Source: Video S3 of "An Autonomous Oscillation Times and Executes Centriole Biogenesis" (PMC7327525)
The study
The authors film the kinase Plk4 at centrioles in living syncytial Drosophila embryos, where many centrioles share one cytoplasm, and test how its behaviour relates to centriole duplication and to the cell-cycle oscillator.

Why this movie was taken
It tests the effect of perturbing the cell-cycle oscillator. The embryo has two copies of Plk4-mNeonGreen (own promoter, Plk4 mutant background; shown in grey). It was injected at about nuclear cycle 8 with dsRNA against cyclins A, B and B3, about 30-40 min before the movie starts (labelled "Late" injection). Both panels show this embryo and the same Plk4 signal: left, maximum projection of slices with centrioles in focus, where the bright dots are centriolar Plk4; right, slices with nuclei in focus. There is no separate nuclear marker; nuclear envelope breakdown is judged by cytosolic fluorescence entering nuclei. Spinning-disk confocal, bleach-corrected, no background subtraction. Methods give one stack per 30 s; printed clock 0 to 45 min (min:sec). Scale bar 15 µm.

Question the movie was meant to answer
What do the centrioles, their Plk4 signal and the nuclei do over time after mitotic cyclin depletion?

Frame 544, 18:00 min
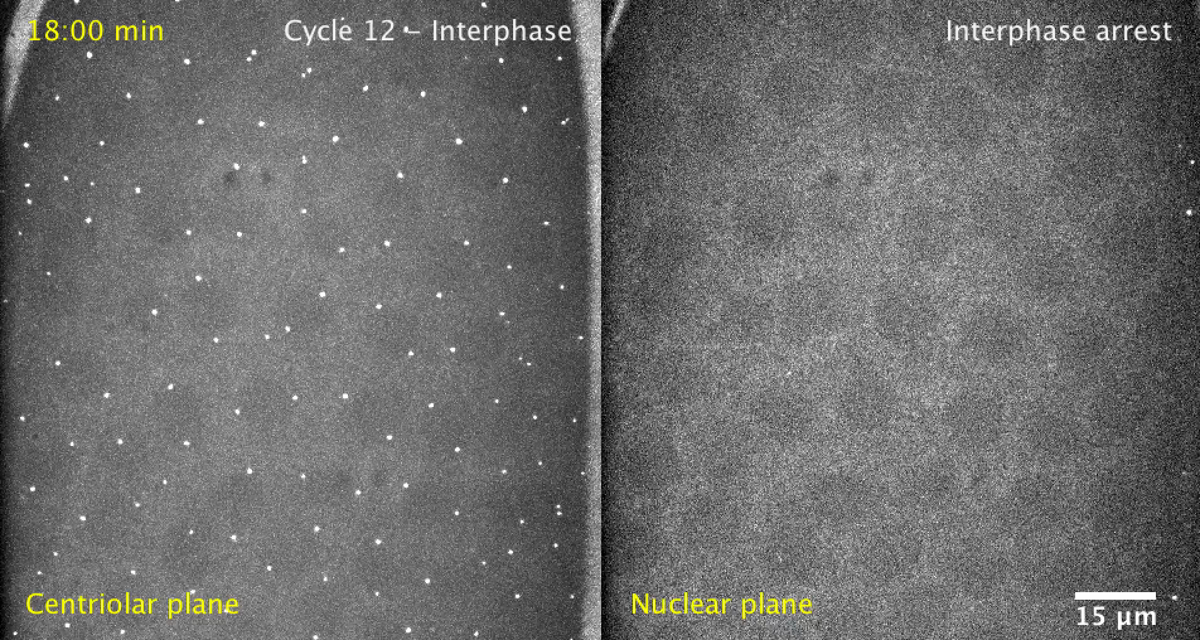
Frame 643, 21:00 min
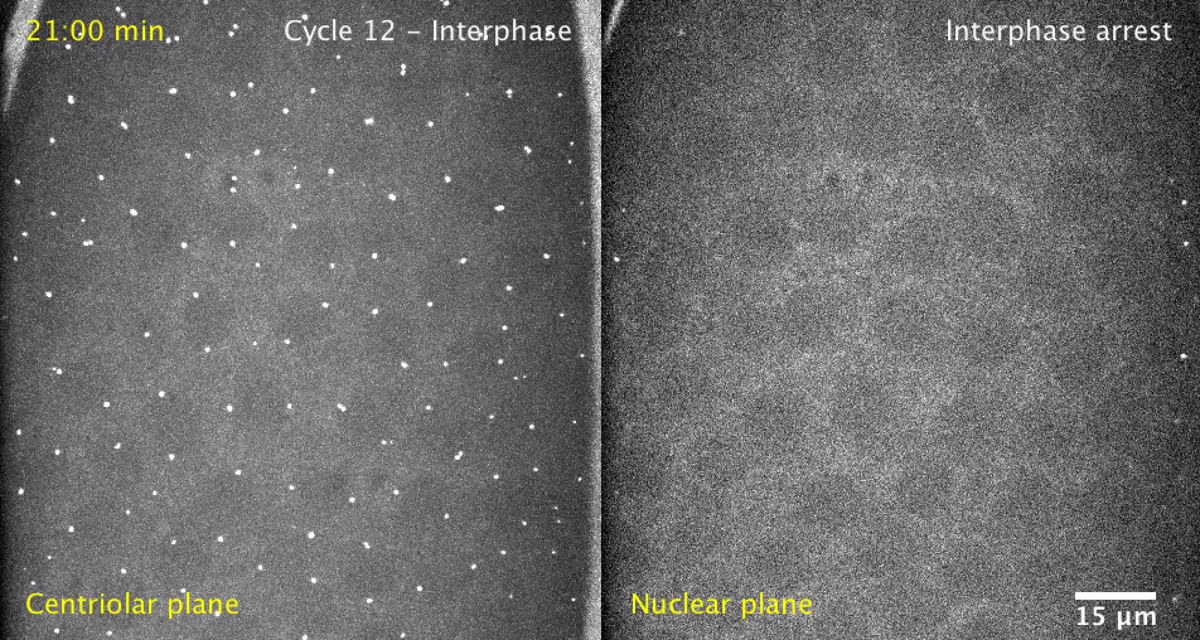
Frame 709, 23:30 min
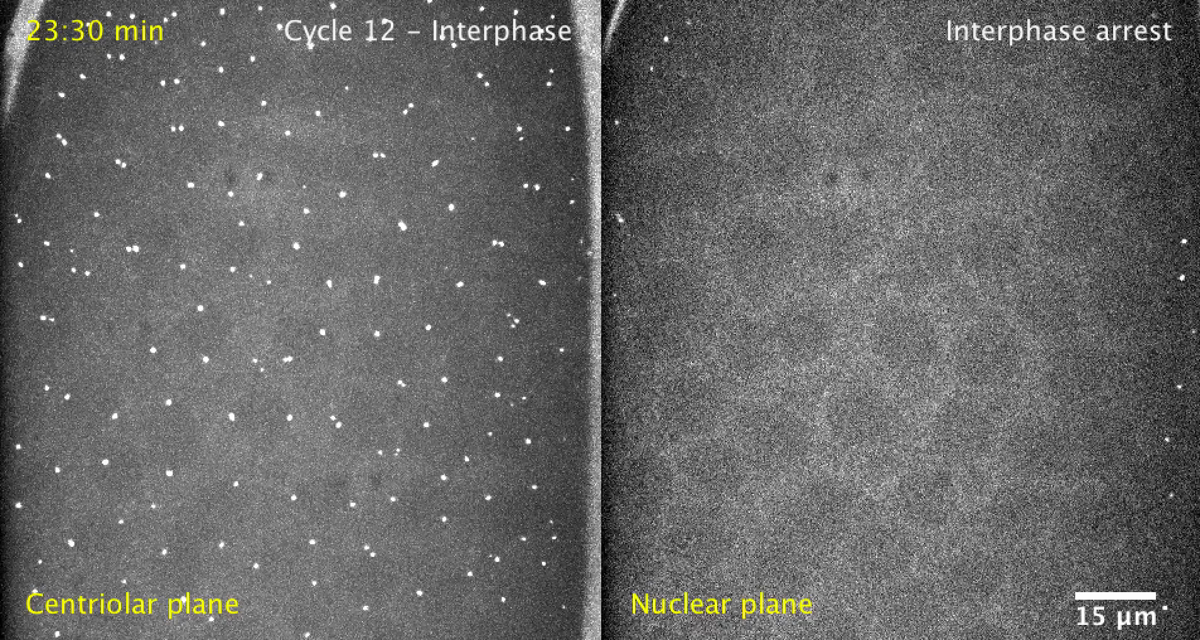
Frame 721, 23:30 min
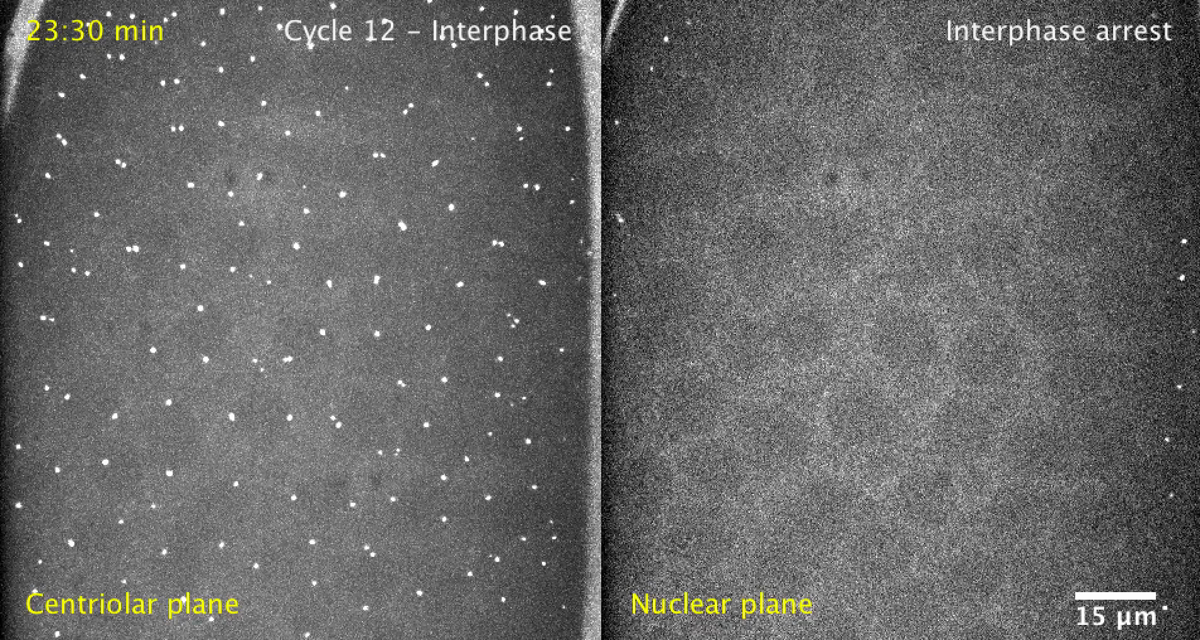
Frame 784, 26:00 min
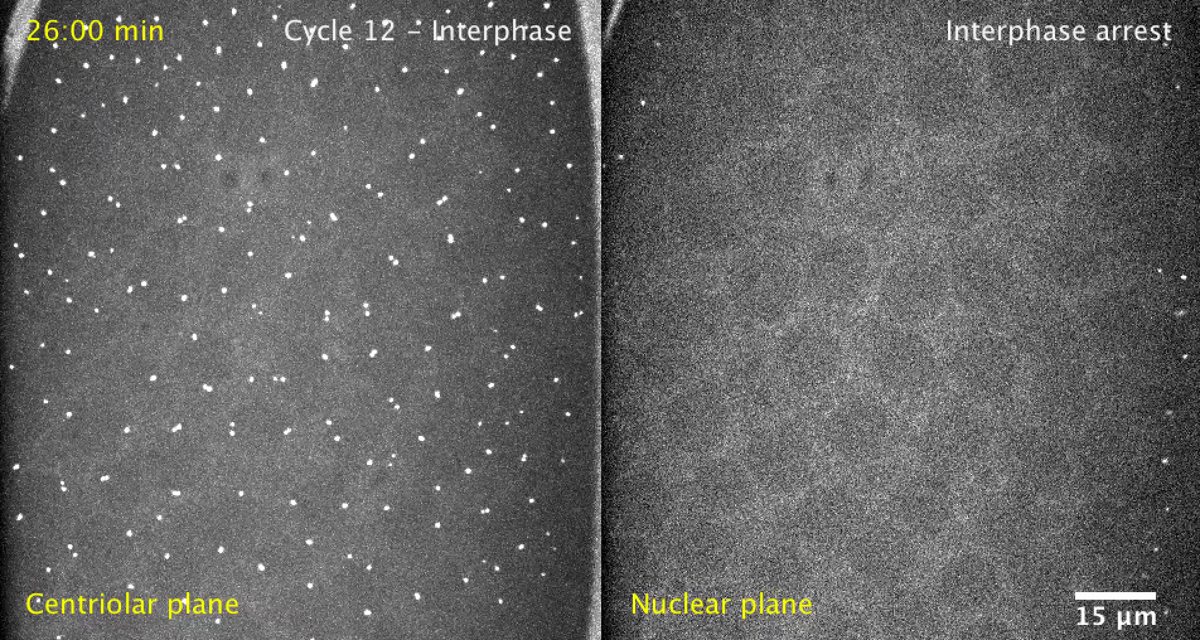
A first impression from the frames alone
Centrioles run a second, slower Plk4 pulse and separate without any nuclear envelope breakdown. Seen: Plk4 dots are lowest near 16:30, brighten by 21:00, reach a second high near 28:00 and ease by 33:30. Single dots become pairs and the number per nucleus rises from about two to between three and four, while nuclei keep excluding Plk4. The two highs (about 06:00 and 28:00) are about 22 min apart, far longer than a normal cycle. Inference: Plk4 recruitment and disengagement retain their own timing when mitotic cyclins are scarce. This is what the experiment was built to test, so its novelty is moderate, but it is the main biological event.

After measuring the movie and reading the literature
Centrioles pulse and divide again while nuclei rest
In one fly embryo whose nuclei are held in interphase by loss of mitotic cyclins, most tracked centrioles gather the kinase Plk4 a second time and new centrioles split off while the nuclei stay intact, which is what the source paper already reports for this movie.

In this one embryo the nuclei stop cycling after mitotic cyclin depletion but the centrioles go round again. The first reader's observation holds; the autonomy read into it is not tested by the movie.

What is seen. In raw signal, 55 of 64 tracked centrioles are brighter at 24-31 min than at 15-19.5 min, 40 of them by more than a quarter; after dividing by the cytosol, 61 of 64 are. Isolated dots give the same answer (53 of 62 raw). In 55 of 60 measurable splits the parent brightens beforehand, and in 41 of 50 its peak falls within 5 min of the split. Pairs form and part, and centrioles per nucleus rise from about 1.8-1.9 to 3.6 by a rough count. Nuclei, absent during mitosis at 0-3.5 min, are visible in all 14 single stacks inspected from 11.5 to 24 min.

What went against the reading. My first rise test was too lenient: shuffled tracks pass it about 65% of the time. The fall after the second high is slight, 83 of 135 tracks once normalised, so it is closer to a broad plateau. My numerical test for nuclear exclusion failed its mitotic control and dipped at 13-14.5 min. That dip coincides with a shift of the array by about 15 um, and the single stacks still show nuclei, but a very brief breakdown cannot be wholly excluded. Early dots are clipped, so pulse heights cannot be compared.

What is untested. Cdk activity was not imaged. The authors concede that residual cell-cycle activity cannot be ruled out, and a later paper stops centrosome duplication by adding a Cdk inhibitor to cyclin dsRNA. In the early-injected embryo (mmc6) centrioles increase without a collective pulse. 'Slower' fits here, about 22 min against 13-15 in the cycling movie, but some arrested embryos in Figure S2B show about 12 min.

What is known. The Video S3 legend states the finding, Figure 5A plots a matching curve and Figure S2B adds five arrested embryos. Continued centrosome duplication in this arrest is older still, by the source's citation. Nothing in the main finding is new.

One lead remains: a weak top-to-bottom order in the second round. It is absent from peak times, comes from one embryo and is confounded by the array shift. Comparing late-injected embryos with a Cdk1 sensor would decide it.

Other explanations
1. Bleach correction, haze or focus creates the second high: about 4%. For: a gain proxy rises over fivefold; background swings 90 to 116; the later decline nearly vanishes on normalising. Against: the rise survives raw (55 of 64) and normalised (61 of 64), and background is highest when dots are dimmest.
2. Two unresolved dots counted as one brighter dot: about 5%. For: pairs are close before parting. Against: isolated dots still rise, 53 of 62 raw, though an unresolved pair would pass as isolated.
3. New dots are noise or refocused centrioles: about 5%. For: fixed-threshold counts are inflated by noise; 128 of 223 births unattributed. Against: pairs visibly part.
4. Brief envelope breakdown: about 4%. For: depth dips at 13-14.5 min and the test lacks a working control. Against: nuclei visible in every single stack from 11.5 to 16 min, absent in true mitosis; no clear doubling of nuclei.
5. Residual cyclin/Cdk as at least a partial timer: about 50%; evidence as above. Untestable here.
6. dsRNA gradient or the cortical shift produces the axial lag: possible; injection site not shown.

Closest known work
Nearest: PMC7327525 (source, opened), same movie, same claim. PMC7608951 (opened at its centrosome passages): centrosomes keep replicating in cyclin-dsRNA arrest, to about eight per nucleus, stopped by added Fruhstart; no Plk4 measured; it also notes anomalous cytoplasmic movements in such arrested embryos. PMC2698964 (McCleland and O'Farrell 2008): tried, not in the open collection, not read; cited by the source for centrosome duplication in this arrest. PMC4331435 (opened): same knockdown and arrest, endoplasmic reticulum. PMC9450887 and PMC10898259: word searches only, nothing on this arrest. Left as new: nothing in the main finding; at most the weak axial order of the second round.

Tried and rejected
63 of 64 rise count: replaced, since shuffled tracks pass about 65%. Automated nuclear depth: rejected, fails the mitosis control; single-stack images used instead. First nuclear detector (63-85 'nuclei'): overcounted. Fixed-threshold dot counts and median flux of all spots: dominated by amplified noise. Background bump at 12-20 min as a residual cell cycle: not supported, since the embryo rim brightens by a similar factor, though rim drift makes this rough. Neighbour triggering: none found. A check returned nothing and was rerun as a check.

